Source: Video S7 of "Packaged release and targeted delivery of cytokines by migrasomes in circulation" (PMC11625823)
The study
The authors study how cells release cytokines such as TNF-α and IL-6. They focus on migrasomes, large vesicles that form on retraction fibres at the trailing edge of migrating cells, and work with mouse monocytes in vivo and with cultured cells.

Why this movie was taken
It is a live-imaging test of the effect of blocking exocytosis. L929 cells (a mouse fibroblast line) stably express IL-6-GFP, shown in yellow; it reports where the tagged cytokine is. There is no separate marker for membrane, cell outline or migrasomes. Top panel: control cell. Bottom panel: cell treated with 10 μM BAPTA-AM, a cell-permeant calcium chelator used here because cytokine exocytosis needs calcium. According to the methods, cells for long time-lapse were grown on fibronectin-coated dishes and imaged by confocal microscopy at 37 °C. One frame every 8 min; the printed clock (HH:MM) runs from 00:00 to 04:56. Scale bar 20 μm in each panel.

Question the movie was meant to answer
Does BAPTA-AM treatment change how much IL-6-GFP signal there is, and where it is, compared with the control over time?

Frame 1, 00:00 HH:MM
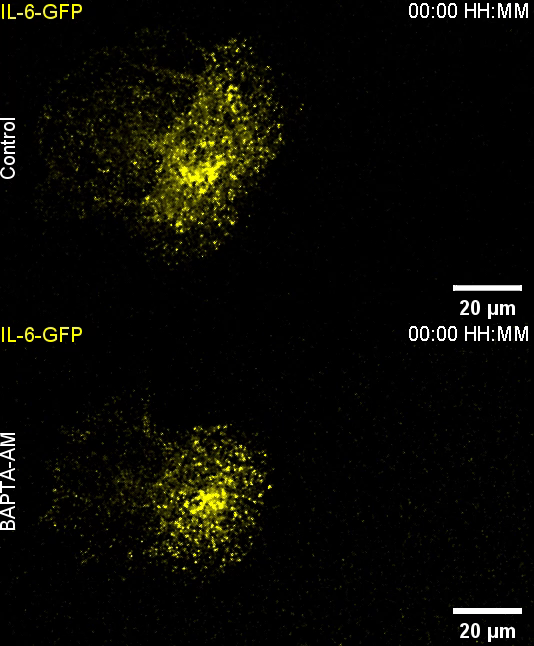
These L929 fibroblasts are making IL-6-GFP and holding a stock of it in many small compartments. A secreted cytokine like IL-6 is normally made into the ER, passes through the Golgi, and leaves in carriers that fuse with the plasma membrane. Cytosolic calcium can trigger that fusion, in many cells through synaptotagmin-type sensors acting on SNAREs. The study asks whether migrating cells also send such carriers rearward into migrasomes for local release. BAPTA-AM enters cells, is trapped by esterases and buffers calcium, so blocked release should leave cytokine behind. In earlier work on L929 cells, BAPTA-AM raised two other cytokines about tenfold in migrasomes but only about 1.3-fold in the cell body (PMC11291916), so the trail is where an effect should show best. Calcium also affects motility and other trafficking steps, so retention alone would not pinpoint fusion.

At the start both cells have the same layout: IL-6-GFP is densest in one central cluster, probably the Golgi region, with discrete puncta, likely transport carriers, spread to the cell edge. The control also has more haze between puncta, perhaps ER. A sparser punctate field lies to one side of each. In the study's companion recording of an untreated IL-6-GFP cell, WGA staining shows the same kind of field as a mesh of retraction fibres, so this is probably ground already crossed. Without a membrane marker here, a thin part of the same cell or a weakly expressing neighbour remains possible, and single puncta cannot be called migrasomes. The BAPTA-AM panel has more background speckle, possibly from different display scaling, so each cell is best compared with its own start.

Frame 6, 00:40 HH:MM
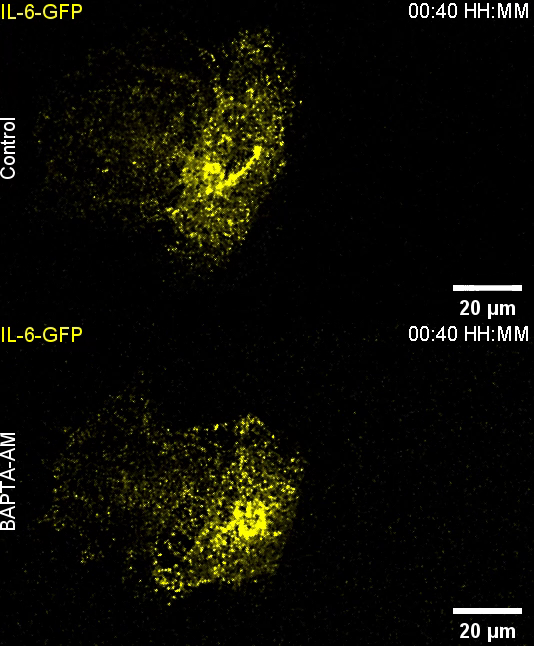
Both cells are rearranging their IL-6-GFP stores while shifting away from the sparse-puncta side, so chelation has not stopped this BAPTA-AM cell from moving. Its front advances about 10 µm and the central cluster travels with it, while the sparse far side stays put. That fits an older trail or a flat rear still attached to fibronectin, or a stationary neighbour.

In the control, the cluster draws out over successive frames into a curved ribbon roughly 15 µm long, beside a dimmer oval that is probably the nucleus. The likeliest reading is Golgi cisternae stretching along microtubules around it; cargo filling an existing ribbon is also possible.

In the BAPTA-AM cell the cluster instead stays compact and becomes larger and brighter, and puncta gather at one trailing corner. The stationary puncta far behind brighten as well, by about half over the first 24 minutes. Cargo held back inside the body would not do that, so a focus change probably accounts for much of the gain. Some early retention or new synthesis could hide beneath it. Neither cell leaves an obvious new strand behind it.

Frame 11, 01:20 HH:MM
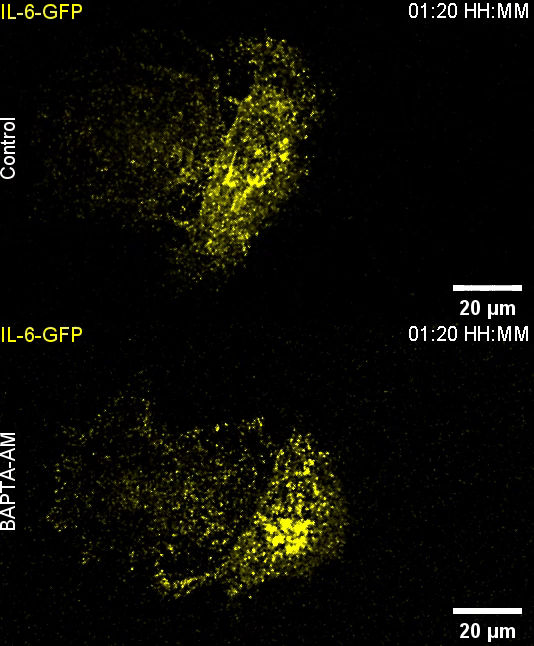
Both cells are pulling their bodies off ground they had covered, and IL-6-GFP puncta remain behind. The BAPTA-AM cell advances about 13 µm and the control about 8 µm, so this chelated cell can still protrude and retract. In the BAPTA-AM cell, an upper corner separates first, then the lower trailing corner thins into a narrow tail. The sparse field widens into the vacated area, while many of its outer puncta hold their positions. This weakens my stationary-neighbour idea: much of the field is probably retraction fibres and migrasomes stuck to fibronectin, or a very thin rear, though only a membrane marker would settle it.

The control's Golgi-like ribbon breaks into shorter pieces, perhaps by remodelling, cargo leaving or tilting out of focus. The BAPTA-AM cluster stays compact and saturated, with bright puncta crowding around it. Retention fits, but a body that is also narrowing would concentrate the same cargo.

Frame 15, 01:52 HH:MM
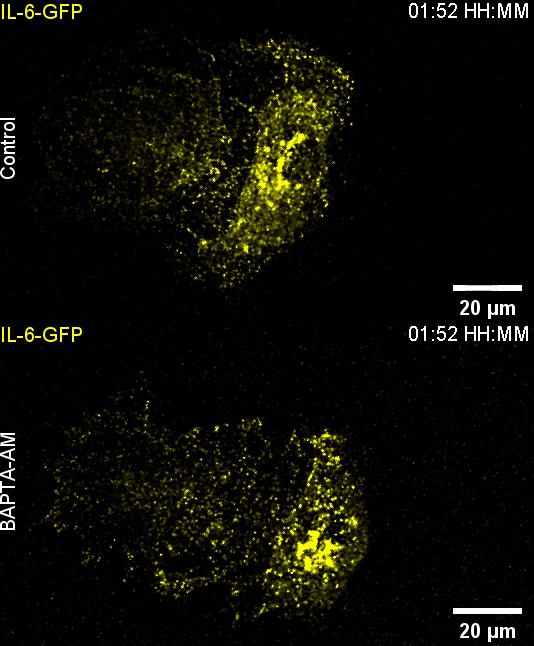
Both fibroblasts keep migrating, and each leaves IL-6-GFP puncta on the ground it vacates, so chelation has blocked neither traction nor rear retraction in this cell. The BAPTA-AM body moves on about 7–9 µm. Its lower tail still reaches the body at 01:36, then loses its continuous signal by 01:52, while the puncta at its far end stay put. That suggests the tail detached or thinned into fibres still stuck to fibronectin. Other puncta line the retreating rear margin, where retraction fibres would arise, but I cannot call them migrasomes. A faint haze persists mid-field in both panels, so a thin, weakly expressing cell remains possible there.

In the control, the Golgi-like pieces line up again as a curved ribbon beside the dim, probably nuclear, oval, which favours remodelling or tilt over lasting cargo loss. A punctate upper front also spreads forward.

The BAPTA-AM cluster stays compact and saturated but does not clearly grow, so this interval adds no evidence for progressive retention.

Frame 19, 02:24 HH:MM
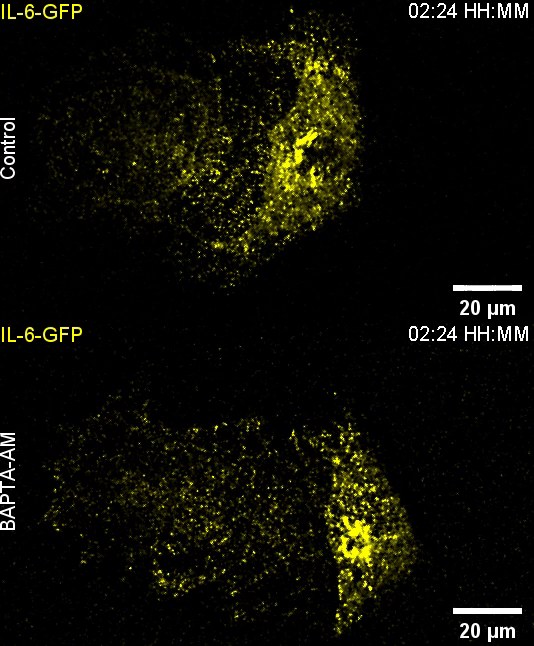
Both fibroblasts keep migrating, and the BAPTA-AM cell is the faster one: its front gains about 14 µm, so traction and rear retraction still work in this chelated cell. Its body becomes a wedge with a nearly straight rear edge and two pointed corners. IL-6-GFP puncta crowd toward that rear, while the advancing front carries mostly haze and finer puncta, as expected if a thin lamella excludes larger organelles.

The BAPTA-AM cluster opens into a ring by 02:00 and travels with the body. Its dark centre, a few µm wide, looks small for a nucleus, so Golgi elements curled around the centrosome are one guess. This is reorganisation; saturation hides any added retention.

The control spreads its upper front about 8 µm while its lower rear stays anchored. The Golgi-like ribbon persists beside the nuclear oval. At 02:00 its body dims by about a quarter and recovers by 02:08, while its old deposits briefly brighten; opposite changes that reverse in 8 minutes point to focus, not secretion. Puncta are roughly twice as dense just behind the control as behind the treated body. Reduced deposition under BAPTA-AM would fit, but so would the treated cell's faster retreat spreading its cargo over more ground, a thin attached rear or different expression.

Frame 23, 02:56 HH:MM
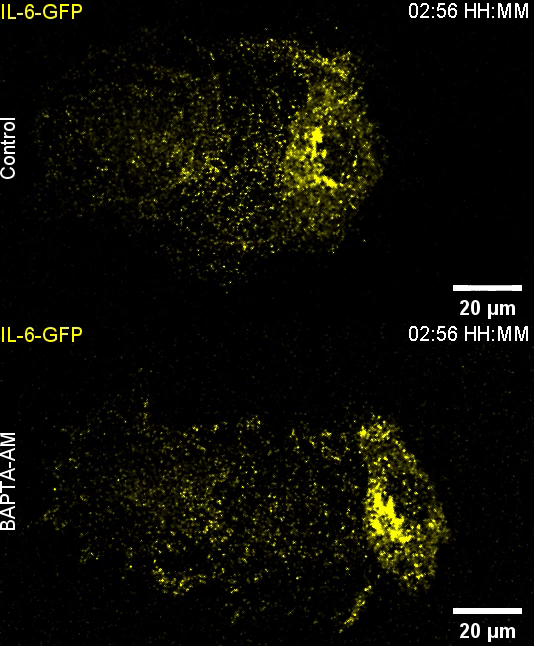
Both fibroblasts now release rear attachments, leaving IL-6-GFP on the dish. In the BAPTA-AM cell, the lower trailing corner is drawn out from 02:40 and by 02:56 is a punctate strand about 14 µm long, barely joined to the body, its far tip fixed as the front gains about 10 µm. This is the clearest retraction-fibre-like structure so far, so chelation has not stopped tagged cargo reaching the trailing edge here; whether the puncta are migrasomes remains unproven.

The BAPTA-AM ring closes into a bright, slanted band behind a newly visible dark oval, probably the nucleus. This matches the control's ribbon-and-nucleus layout and supports Golgi reorganisation.

The control's anchored lower rear withdraws by 02:48, leaving puncta behind, while its front advances about 5 µm. Its body signal also drops by about 15% at that step, whereas the BAPTA-AM cluster stays saturated. Retention under chelation would give such a contrast, but the control's oldest deposits brighten slightly at the same moment, as they did in the brief dip at 02:00. The focus probably moved toward the dish, which argues against bleaching and leaves little to read about release.

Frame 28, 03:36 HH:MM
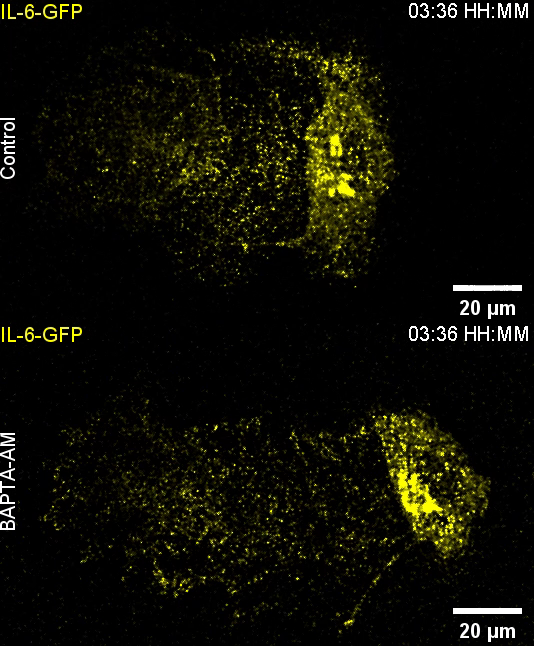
Both fibroblasts now pull retraction-fibre-like strands from their rear corners. In the BAPTA-AM cell, the strand roughly doubles to about 29 µm and thins as the front gains about 12 µm. Its far tip stays almost fixed and keeps a bright spot, as expected of a membrane tether held on fibronectin. The control forms a similar strand, about 18 µm long, from 03:12 as its rear closes in by about 6 µm while its front gains about 5 µm. Chelation has therefore not prevented this step, or kept tagged IL-6 out of it, in this cell; the tip spot could be a migrasome, but that is unproven.

The control's Golgi-like ribbon separates into two compact patches, probably by remodelling or tilt. The BAPTA-AM band stays saturated behind the nucleus, and bright puncta still fill the body even as it broadens, so narrowing is a weaker explanation for its brightness. Retention remains possible, but both bodies brighten by only about a tenth over this interval, so nothing here sets the treated cell apart. Deposits remain about twice as dense just behind the control, but expression and the speed of retreat may differ.

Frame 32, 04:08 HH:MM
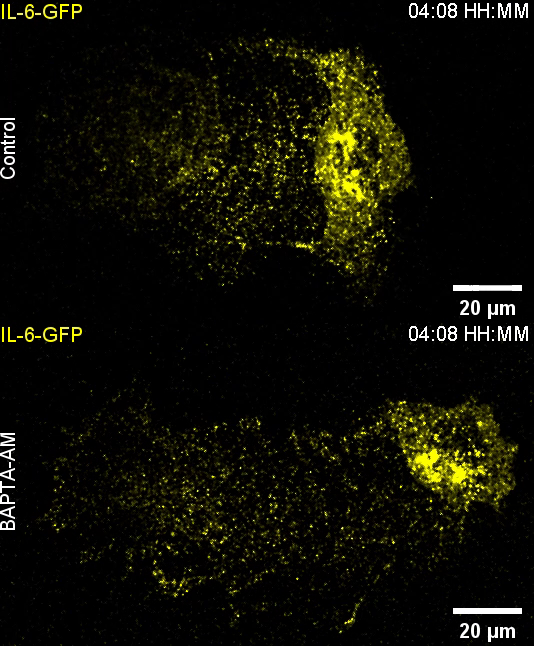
Both fibroblasts are remodelling their trailing attachments, and the BAPTA-AM cell is turning. Its front stalls until about 04:00 while its upper side spreads about 7 µm; the front then advances 7–8 µm as the lower corner pulls in, so chelation still permits bursts of protrusion. From about 04:00, after the upper side has begun to spread, its Golgi-like band swings to a flatter angle and then splits into two lobes beside the dim, probably nuclear, oval, suggesting that these organelles reorient with the body. New puncta lie where the corner withdrew.

The BAPTA-AM strand loses its link to the body, and its near part breaks into sparse puncta. The anchored end stays bright, which fits a severed or thinning retraction fibre. The control strand persists, with a bright segment near the body that could be a swelling or bunched membrane.

The control's front advances only about 5 µm, and its two patches spread into an irregular cluster. Its body brightens by nearly a quarter while its oldest deposits dim by a similar fraction, most of it after 03:44. The two changing together in opposite directions suggests the focal plane is rising off the dish, so neither is good evidence about release. The saturated BAPTA-AM cluster shows no clear gain.

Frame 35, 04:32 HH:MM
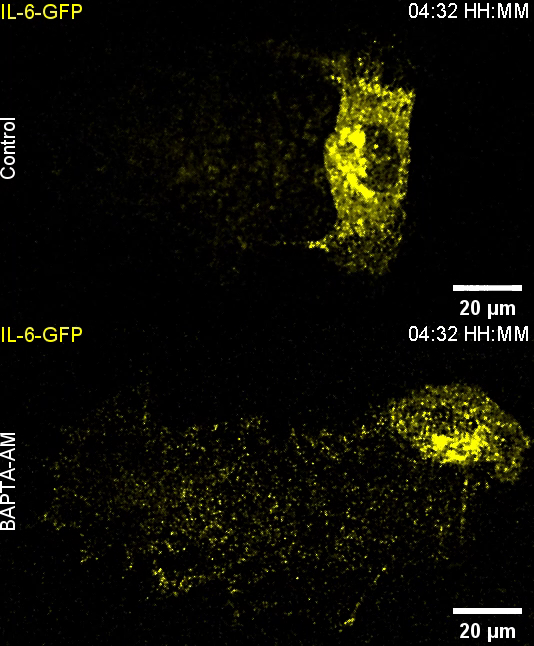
Both cells are tightening their bodies while the BAPTA-AM cell keeps turning. Its lower margin withdraws about 9 µm, and by 04:16 a new punctate strand hangs below it, reaching roughly 20 µm by 04:32. This looks like another retraction fibre, so the chelated cell still draws out rear membrane carrying tagged IL-6. The two Golgi-like lobes merge into a band along the retreating side, behind the nuclear oval, with no clear gain in signal. The front first pulls back about 5 µm, then pushes out again to reach the field edge by 04:32, so it wavers rather than leads steadily.

The control's front nearly stalls as its rear and lower end draw in, carrying the strand's bright near segment along. Its deposits fade across the whole vacated field, old and new alike: they lose about half their signal in the single step to 04:16, as the body brightens and the nucleus sharpens. The dim field keeps the same pattern of puncta. Focus rising off the dish explains this best; gradual release should not strike deposits of every age at once, and bleaching should also dim the body. Some deposit-specific loss remains possible, but the control's fading and brightening say little about secretion. The BAPTA-AM deposits remain visible.

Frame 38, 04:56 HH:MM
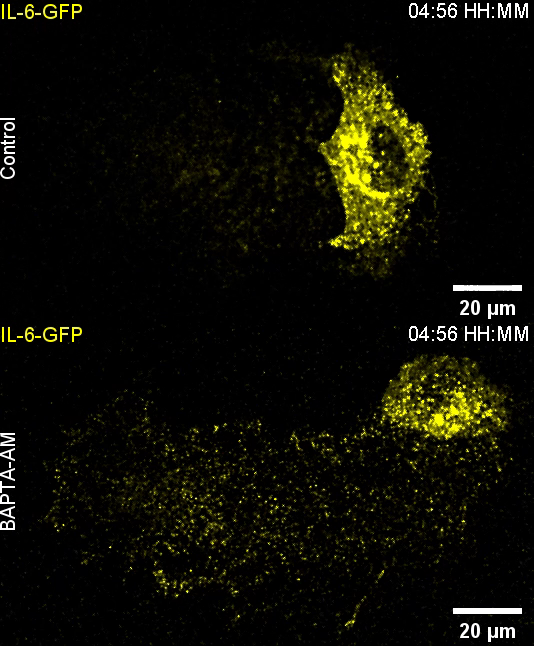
The BAPTA-AM cell completes a roughly right-angle turn: its upper margin advances about 8 µm, its lower side withdraws by a similar distance, and the former front pulls back from the field edge. Chelation has therefore not abolished repolarisation here. The newer strand loses its link to the body by 04:48, leaving puncta behind, while the older detached strand stays put.

Its Golgi-like band breaks into smaller patches among scattered bright puncta by 04:48 and partly regathers by 04:56. Dispersal, carrier exit or tilt could explain this, but it argues against steady build-up in that cluster.

The control bows into a crescent: its central front gains about 5 µm, its rear is scalloped into two hollows between held corners and a small central spur, probably points of attachment, and IL-6-GFP rims the nucleus more fully.

By the end, the control's deposits remain dim while the BAPTA-AM trail stays punctate. Blocked release of IL-6 already delivered to the trail could produce such a contrast, but the control's deposits hardly fade further in this interval. The difference therefore mostly persists from the earlier step that also brightened the body and is best put down to focus. One cell per condition cannot settle it.

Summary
IL-6-GFP probably passes through the ER and Golgi, then enters carriers that either fuse with the plasma membrane or reach the rear of the migrating cell. At 00:00 both fibroblasts hold a bright, Golgi-like store and scattered puncta. A sparser punctate field lies behind each one. Newly vacated ground later merges with that field, so it is probably mostly each cell's earlier trail.

Both cells then migrate and shed tagged cargo. The BAPTA-AM cell's lower trailing corner detaches around 01:52, and a strand is drawn out from 02:40. The control forms a similar strand from 03:12. By 02:56 the Golgi-like store lies behind a probable nucleus in both cells. The treated cell turns between about 03:40 and 04:56, leaving a second strand and punctate ground. The control slows into a crescent with a bright body. Calcium chelation therefore stopped neither movement nor delivery of IL-6-GFP to the trail in this cell.

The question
Not convincingly, from this pair alone. At 04:56 the treated cell's trail is bright and the control's is very dim, which looks like calcium-dependent release from the trail, blocked by BAPTA-AM. The timing argues otherwise. From about 02:30 to 03:44 the control's deposits hold steady, as the treated cell's do. They then dim as its body brightens, and lose about half their signal in one step, 04:08 to 04:16, across old and new ground alike, with the pattern of puncta preserved. Through most of the movie the control's body and oldest deposits change in opposite directions, so focus is the best explanation. Before that shift the treated trail is not the brighter one; just behind the body it is about half as dense as the control's. The cell bodies show no sustained treatment difference: the treated store's early brightening is matched by its stationary deposits, and it later disperses.

Other evidence does support the idea. In earlier L929 work, BAPTA-AM raised two other cytokines about tenfold in migrasomes but only 1.3-fold in the body (PMC11291916), and a commentary on monocyte migrasomes describes a similar trail-weighted effect for TNF and IL-6 (PMC11977381). In the study's companion TNF-α-GFP movie, control deposits fade to about a tenth between 01:30 and 05:00 without the body brightening, while treated deposits largely persist. Here, one cell per condition, without a membrane marker or fixed focus, cannot establish blocked exocytosis.

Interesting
1. The treated cell's IL-6-GFP front advances about 73 µm by 04:08, against about 39 µm for the control. Buffering calcium might weaken adhesion, but in the companion TNF-α-GFP pair treated and control cells travel similar distances, so cell-to-cell variation is likelier. The true leading edge is unmarked: WGA in another companion movie shows a lamella extending well beyond the dense IL-6 signal. Confidence in a drug effect is low. Track many cells with vehicle controls, a membrane marker and a calcium indicator.

2. Puncta carpet the whole vacated footprint in both cells, beyond the few obvious strands. A retraction-fibre network with migrasomes is favoured, because WGA in the companion untreated IL-6-GFP cell reveals a dense mesh of fibres over the same kind of field. Ventral membrane torn off on fibronectin remains possible for individual puncta. Test with TSPAN4 and membrane markers, electron microscopy, and anti-GFP staining before and after permeabilisation to separate enclosed from exposed cytokine.

3. The Golgi-like store sits on the rear side of the nucleus in both cells. In RPE1 cells the nucleus–Golgi axis instead points along the direction of migration, though other settings place the Golgi behind (PMC8963884); secretory carriers gather at the rear in migrating L929 cells (PMC11291916). A rear Golgi might favour rearward delivery. As the treated cell turns, its upper margin begins to spread before the store swings, so the store may follow the turn rather than set it. Confidence in the position is moderate, and in cause low. Image Golgi, centrosome and nuclear markers, then perturb microtubules and track carriers.

